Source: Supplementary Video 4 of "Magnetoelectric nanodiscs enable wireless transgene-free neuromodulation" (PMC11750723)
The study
The authors make magnetoelectric nanodiscs (MENDs, Fe3O4–CoFe2O4–BaTiO3, about 250 nm across), designed to turn a magnetic field into a local electric potential, and test whether and how they affect neurons in culture and in mice.

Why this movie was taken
It is part of the tests of mechanism. Primary hippocampal neurons from newborn rats express the calcium sensor GCaMP6s (green, brighter when calcium rises) and have MENDs settled on them; the MENDs are not labelled. The bath contains 1 µM tetrodotoxin (TTX), which blocks voltage-gated sodium channels. Magnetic field is applied in repeated 2 s epochs (constant 220 mT plus alternating 10 mT at 150 Hz); the epoch times are not given in the caption. Single panel, after an opening title card. The paper gives 1 frame per second for this type of imaging. The caption says real time; the printed clock ends at 05:07, apparently min:s. No scale bar is visible in the frames supplied.

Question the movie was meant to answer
With sodium channels blocked, does GCaMP6s fluorescence change during the recording, and if so in which cells, when and how strongly?

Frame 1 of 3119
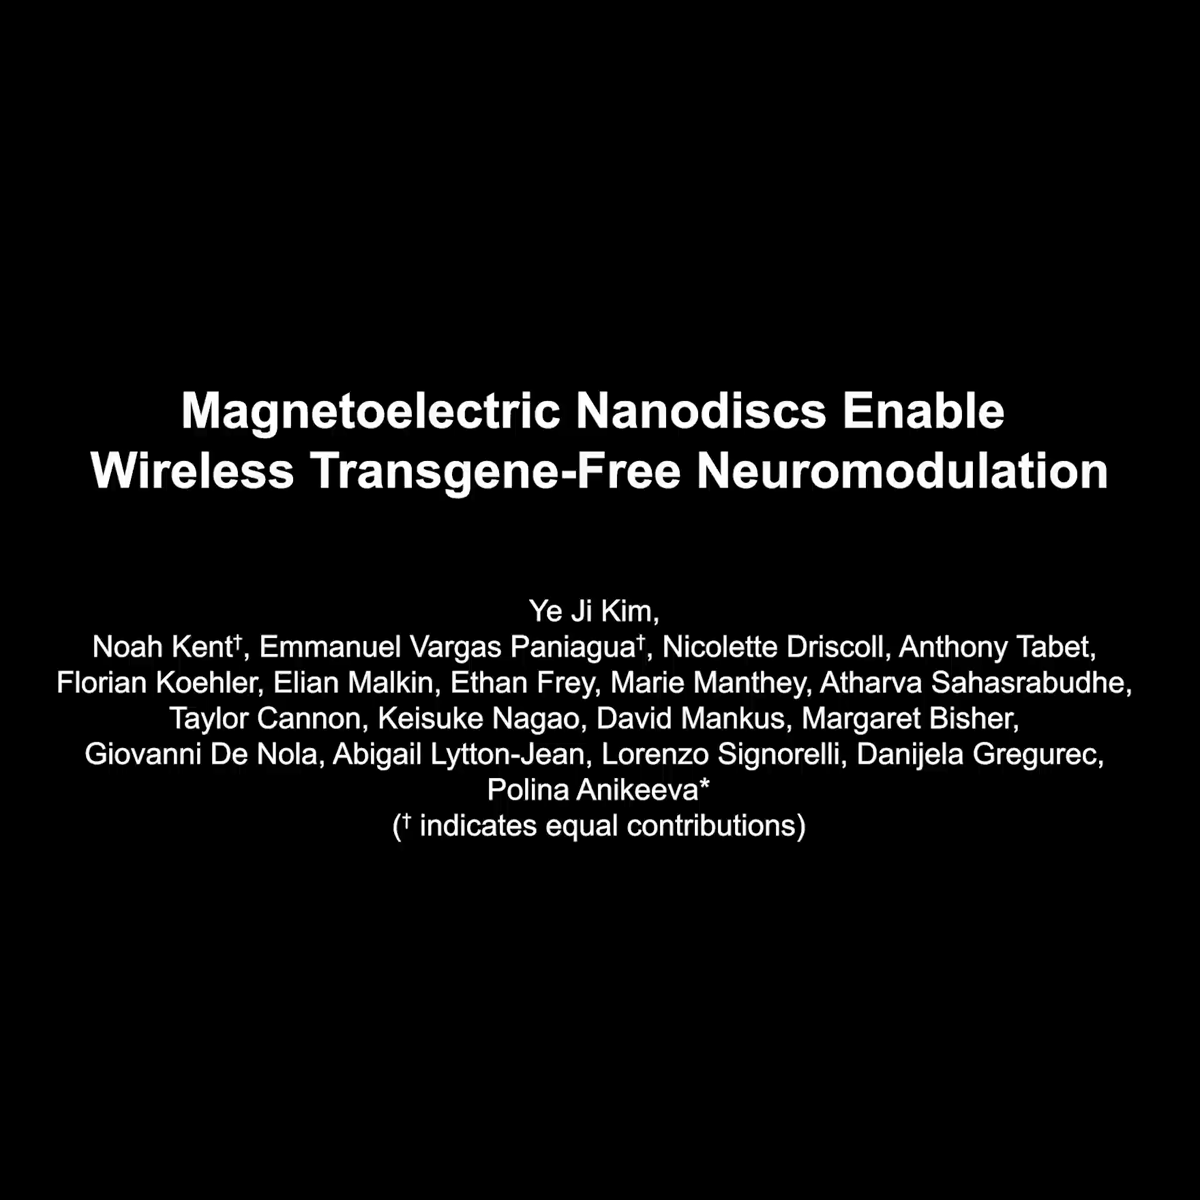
Hippocampal neurons from newborn rats rebuild a synaptic network in the dish, and they normally fire when depolarisation opens voltage-gated sodium channels. The resulting action potential spreads along the axon, opens voltage-gated calcium channels and triggers transmitter release that recruits other neurons. GCaMP6s reports the calcium that enters, brightening over a fraction of a second and fading over a second or more, so at one frame per second it shows bursts and sustained rises better than single spikes.

Here TTX blocks the sodium channels, which should silence spikes and the network activity they drive. It leaves calcium channels, spontaneous vesicle release, glutamate receptors and internal calcium stores working. The test is therefore whether MENDs on the membrane, driven by the field, still raise calcium. If neurons stay dim, calcium responses seen without TTX probably depend on sodium spikes; if they brighten, the discs could be opening calcium channels directly or letting calcium in by another route, though spontaneous events would have to be excluded.

The neurons' state cannot yet be judged: this frame is only a title card, with no cells or GCaMP6s signal. Its title states the paper's overall claim and is not evidence about this culture, so resting calcium must be read from the first imaging frames.

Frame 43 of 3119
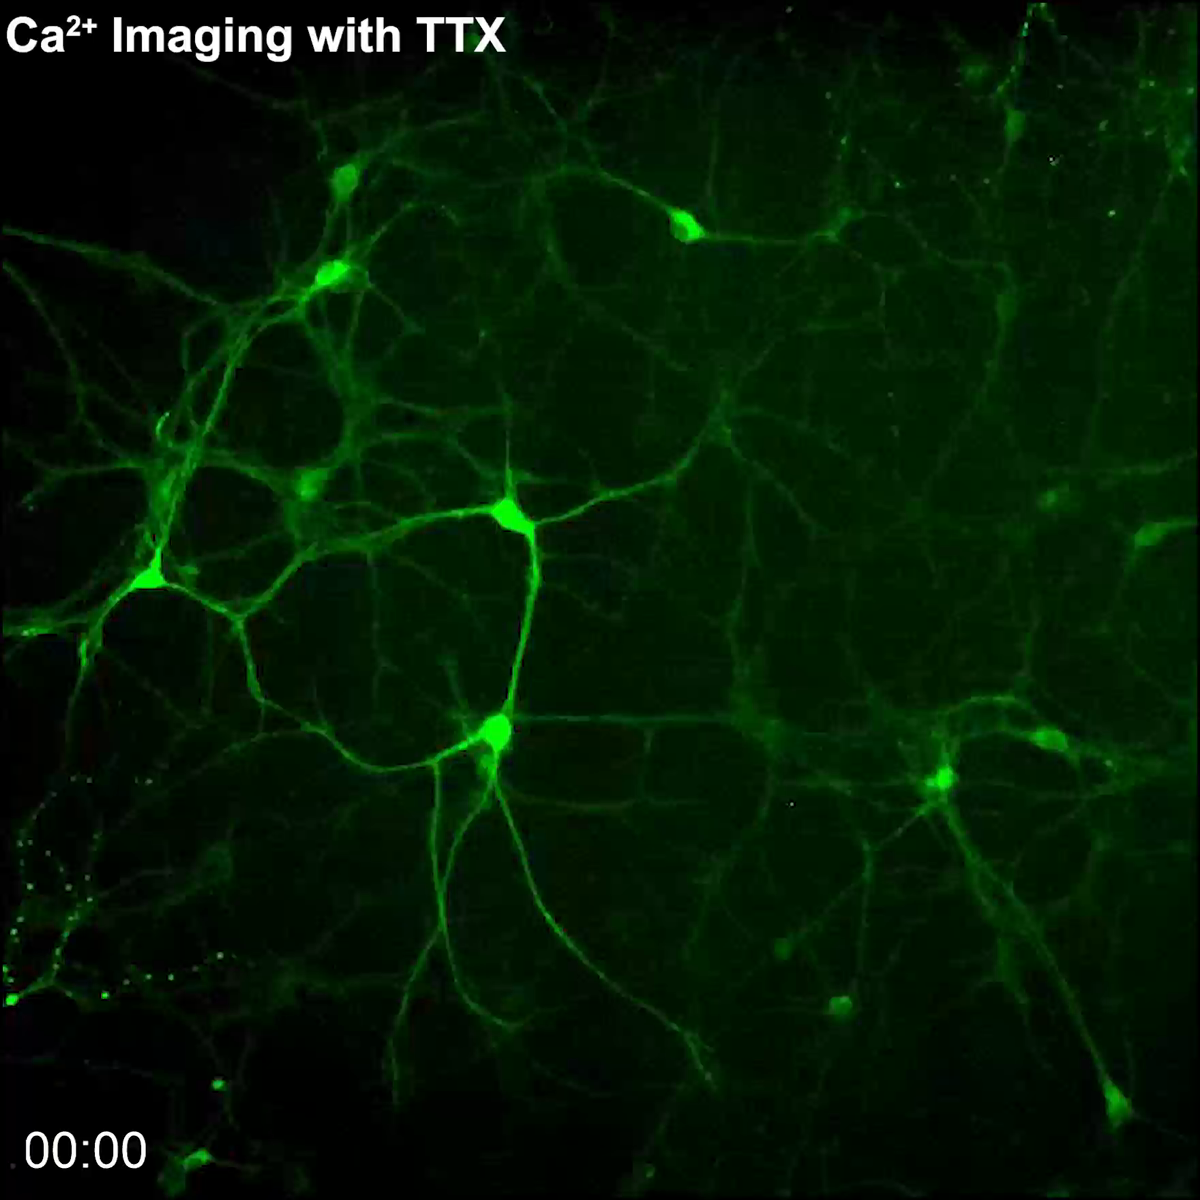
The hippocampal neurons have built a connected network: about a dozen cell bodies send out branching processes that cross and run alongside one another, so synaptic contacts are likely, though synapses themselves are not resolved. Three or four neurons stand out with strong GCaMP6s signal in the soma and main dendrites, while others are faint. At this single time point (clock 00:00) that difference cannot be read as activity, because a cell with more sensor protein also looks brighter at the same resting calcium. With TTX present, uneven expression is the likelier cause, but only a change within each cell will tell. The brightest somata look close to saturation, so their dendrites and the dimmer neurons may reveal a rise better.

Most neurites are smooth and continuous, as in healthy cells. A few at the edges of the culture are beaded, which could mean axonal varicosities or degenerating processes; those spots should not be taken for the unlabelled MENDs.

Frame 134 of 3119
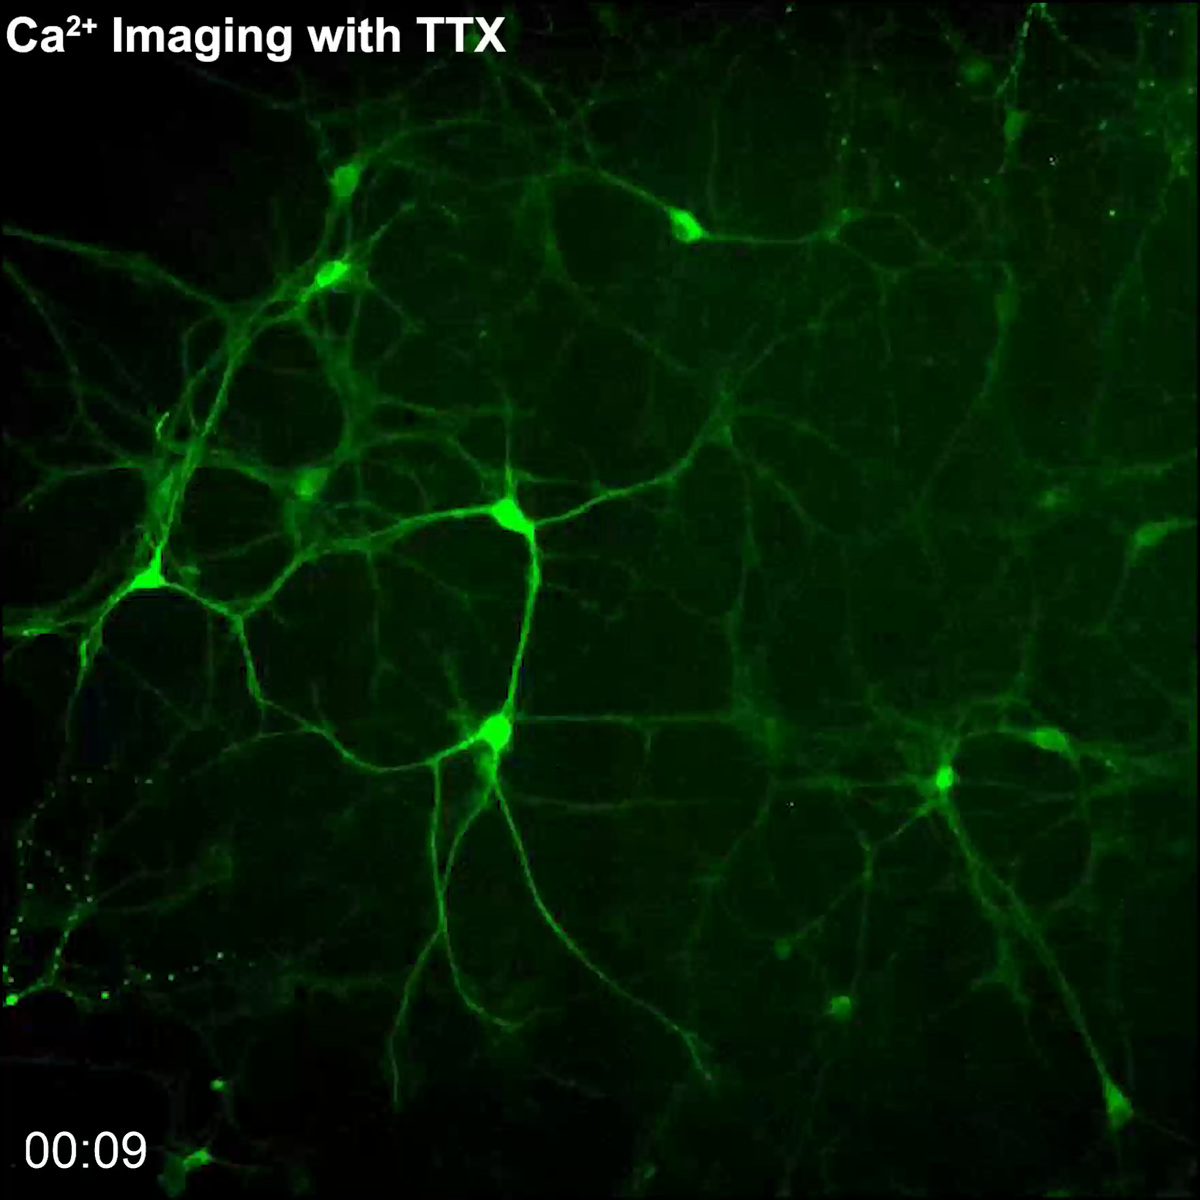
The neurons first lose a little calcium, then hold steady until the last second. Over the first three seconds GCaMP6s falls by about a quarter in the long dendrites below the central pair, and slightly in the upper-left somata and lower-right neuron, but hardly at all in the beaded processes. That looks like the tail of a rise that began before recording, being cleared by pumps and exchangers. The same few cell bodies stay bright throughout, which favours uneven sensor expression over ongoing activity.

At 00:09 the long dendrites brighten by about 40% in one image, and the upper-left and lower-right somata by 10–20%, so a shared rise may be starting.

The five steady seconds between fit TTX having silenced spike-driven activity, but do not prove it: untreated hippocampal cultures can also pause for tens of seconds between bursts. The early tail already hints that calcium events occur here. No field label is shown, so the steady stretch serves only as a baseline for each cell.

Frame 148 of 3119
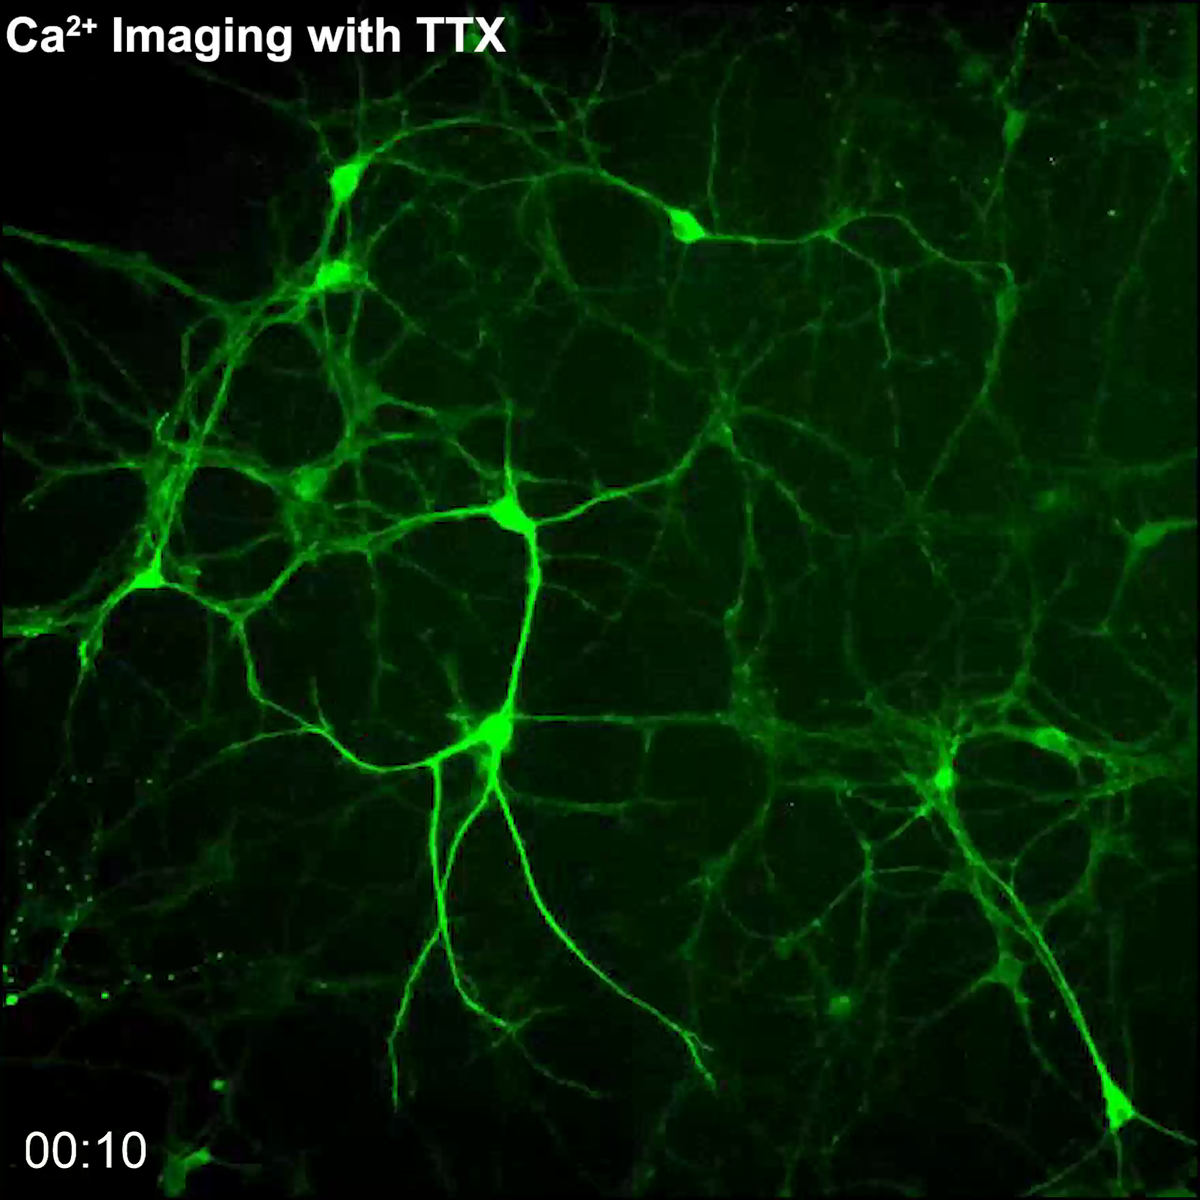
Many hippocampal neurons now raise their calcium together despite TTX: between clock 00:09 and 00:10, GCaMP6s doubles in the long dendrites below the central pair and more than doubles in the neuron at the lower-right edge and in one of the upper-left somata. It also brightens fine neurites across the network, and a nearly invisible neuron beside the lower-right dendrites appears with its processes. The beaded processes keep both their brightness and their sharpness, which argues against brighter illumination or a focus shift; fine neurites look clearer because they contain more calcium-bound sensor.

Onset within about a second in separate cells suggests a shared trigger. If a field epoch began here, which is not marked, MENDs might be depolarising membranes enough to open voltage-gated calcium channels, or admitting calcium by another route, without sodium spikes. Incomplete TTX block and a spontaneous network burst remain alternatives. One imaging time point cannot show how long the rise lasts; its decay, and repetition with later epochs, will be telling.

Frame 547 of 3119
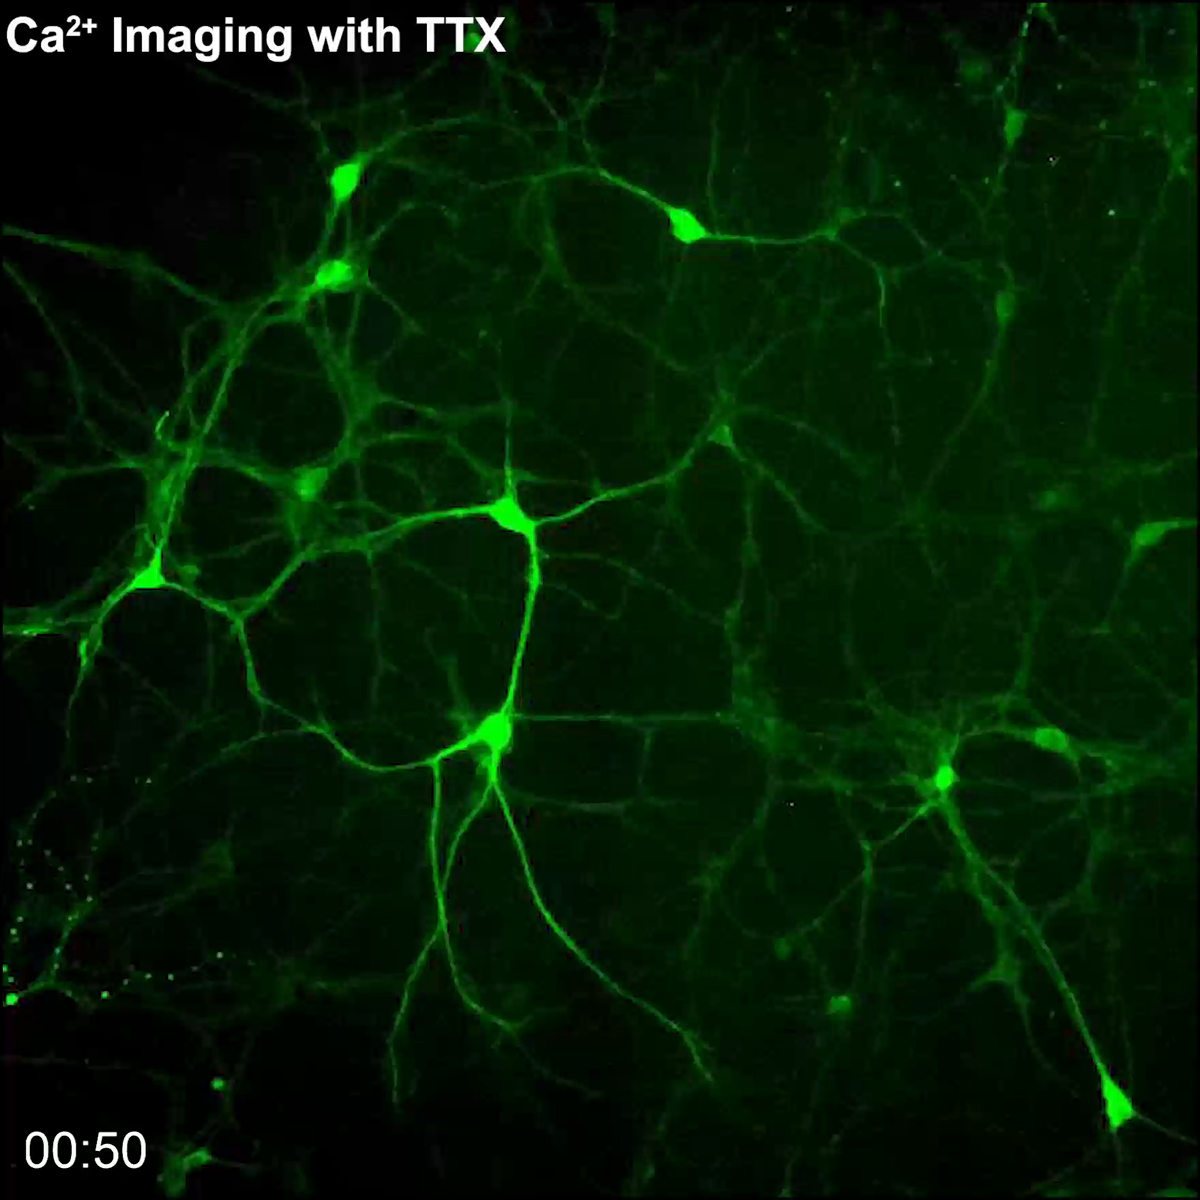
The neurons raise calcium together again and again, before and after the first marked field epoch. The first rise has two peaks, at 00:10 and 00:14, and clears by about 00:20. A smaller one passes at 00:25 with no field label. The label marks the field on at 00:30–00:31 with dendrites still dim; they brighten at 00:32, peak at 00:35 and are dim again by 00:40. Further short rises follow at 00:42 and 00:45, and the strongest at 00:49, when the long central dendrites reach about three times their resting GCaMP6s signal and the right-edge neuron also joins. The beaded processes barely change.

Since 00:10 and 00:25 carry no label, those rises were probably spontaneous, contrary to the field trigger I suggested.

The rise at 00:32 comes about two seconds after the field began and could be MEND-driven calcium entry without sodium spikes. Its size lies within the range of the unmarked rises, though, and the later train looks like repeated network bursts rather than one climb. Such synchrony is unexpected in TTX: in another hippocampal culture, made to oscillate by removing magnesium, 1 µM abolished synchronous calcium oscillations (PMC8167095). Incomplete block is therefore possible.

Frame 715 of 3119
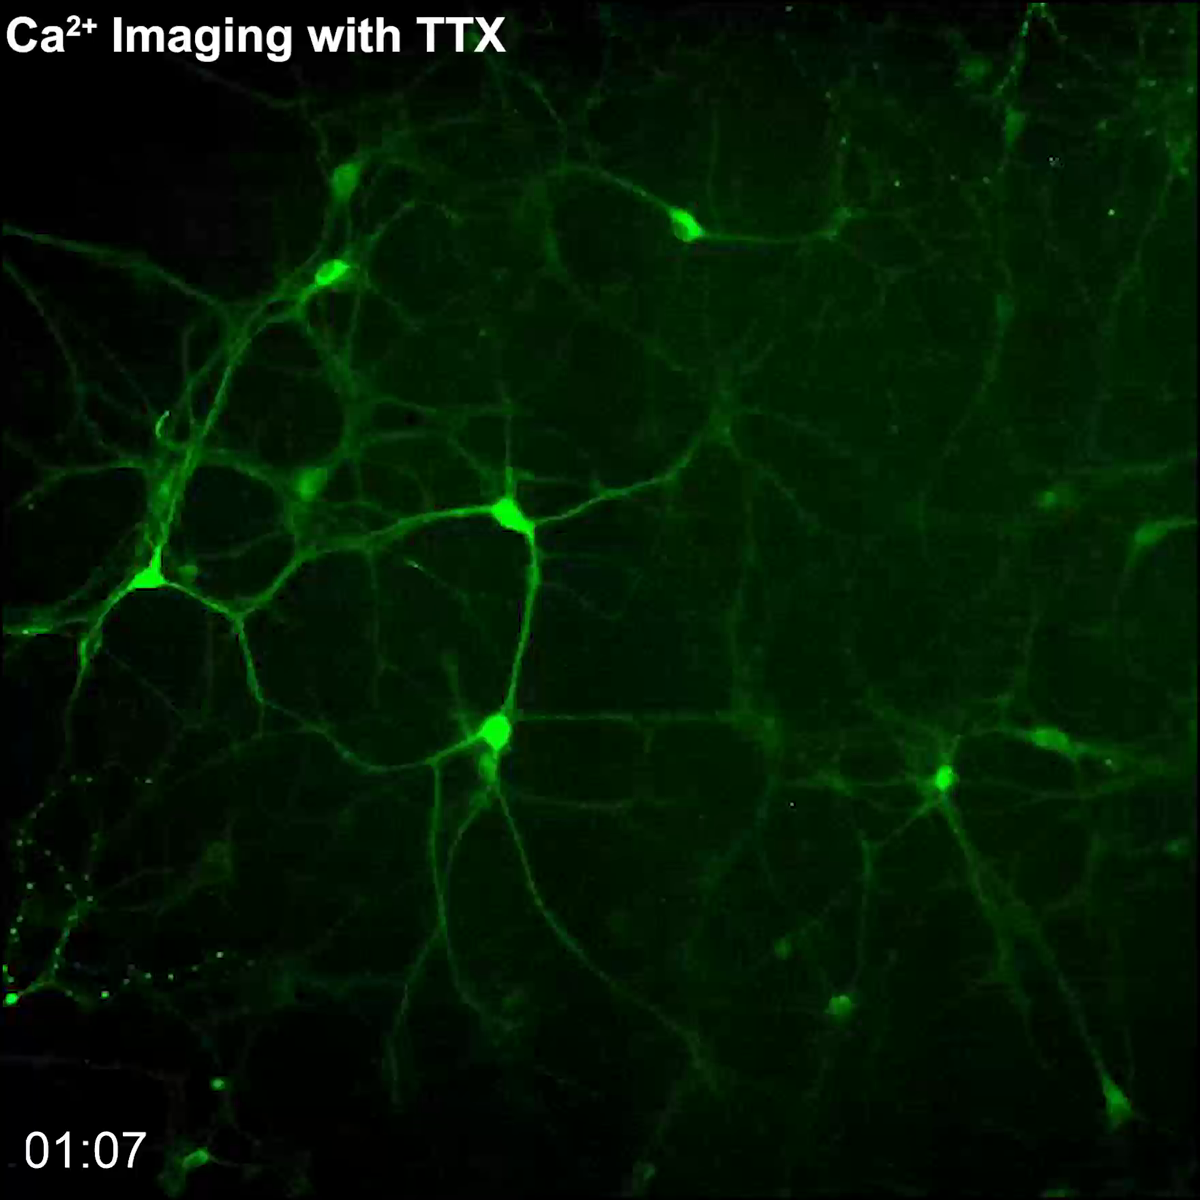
The neurons clear the last and largest rise of the train and then rest. Between clock 00:50 and 00:53, GCaMP6s falls to near baseline in the dendrites of the central pair, while the fine neurites nearly vanish; the upper-left and lower-right somata follow over a few more seconds. From then to 01:07 the cells hold a low, steady level. Such a fast fall fits calcium entry stopping while pumps and exchangers clear the cytosol, at about the speed GCaMP6s can follow; thin dendrites empty first because they have more membrane for their volume. It makes continuing store release unlikely. The beaded processes hardly dim, so the loss is not uniform illumination change.

One short stretch of thin neurite below the upper central neuron brightens alone from about 00:59, is brightest near 01:01–01:05 and has partly faded by 01:07. This may be local calcium entry or release, which TTX need not block, though a neurite moving into focus is possible. No field label appears in this quiet stretch, so the link between field and calcium still needs the next marked epoch.

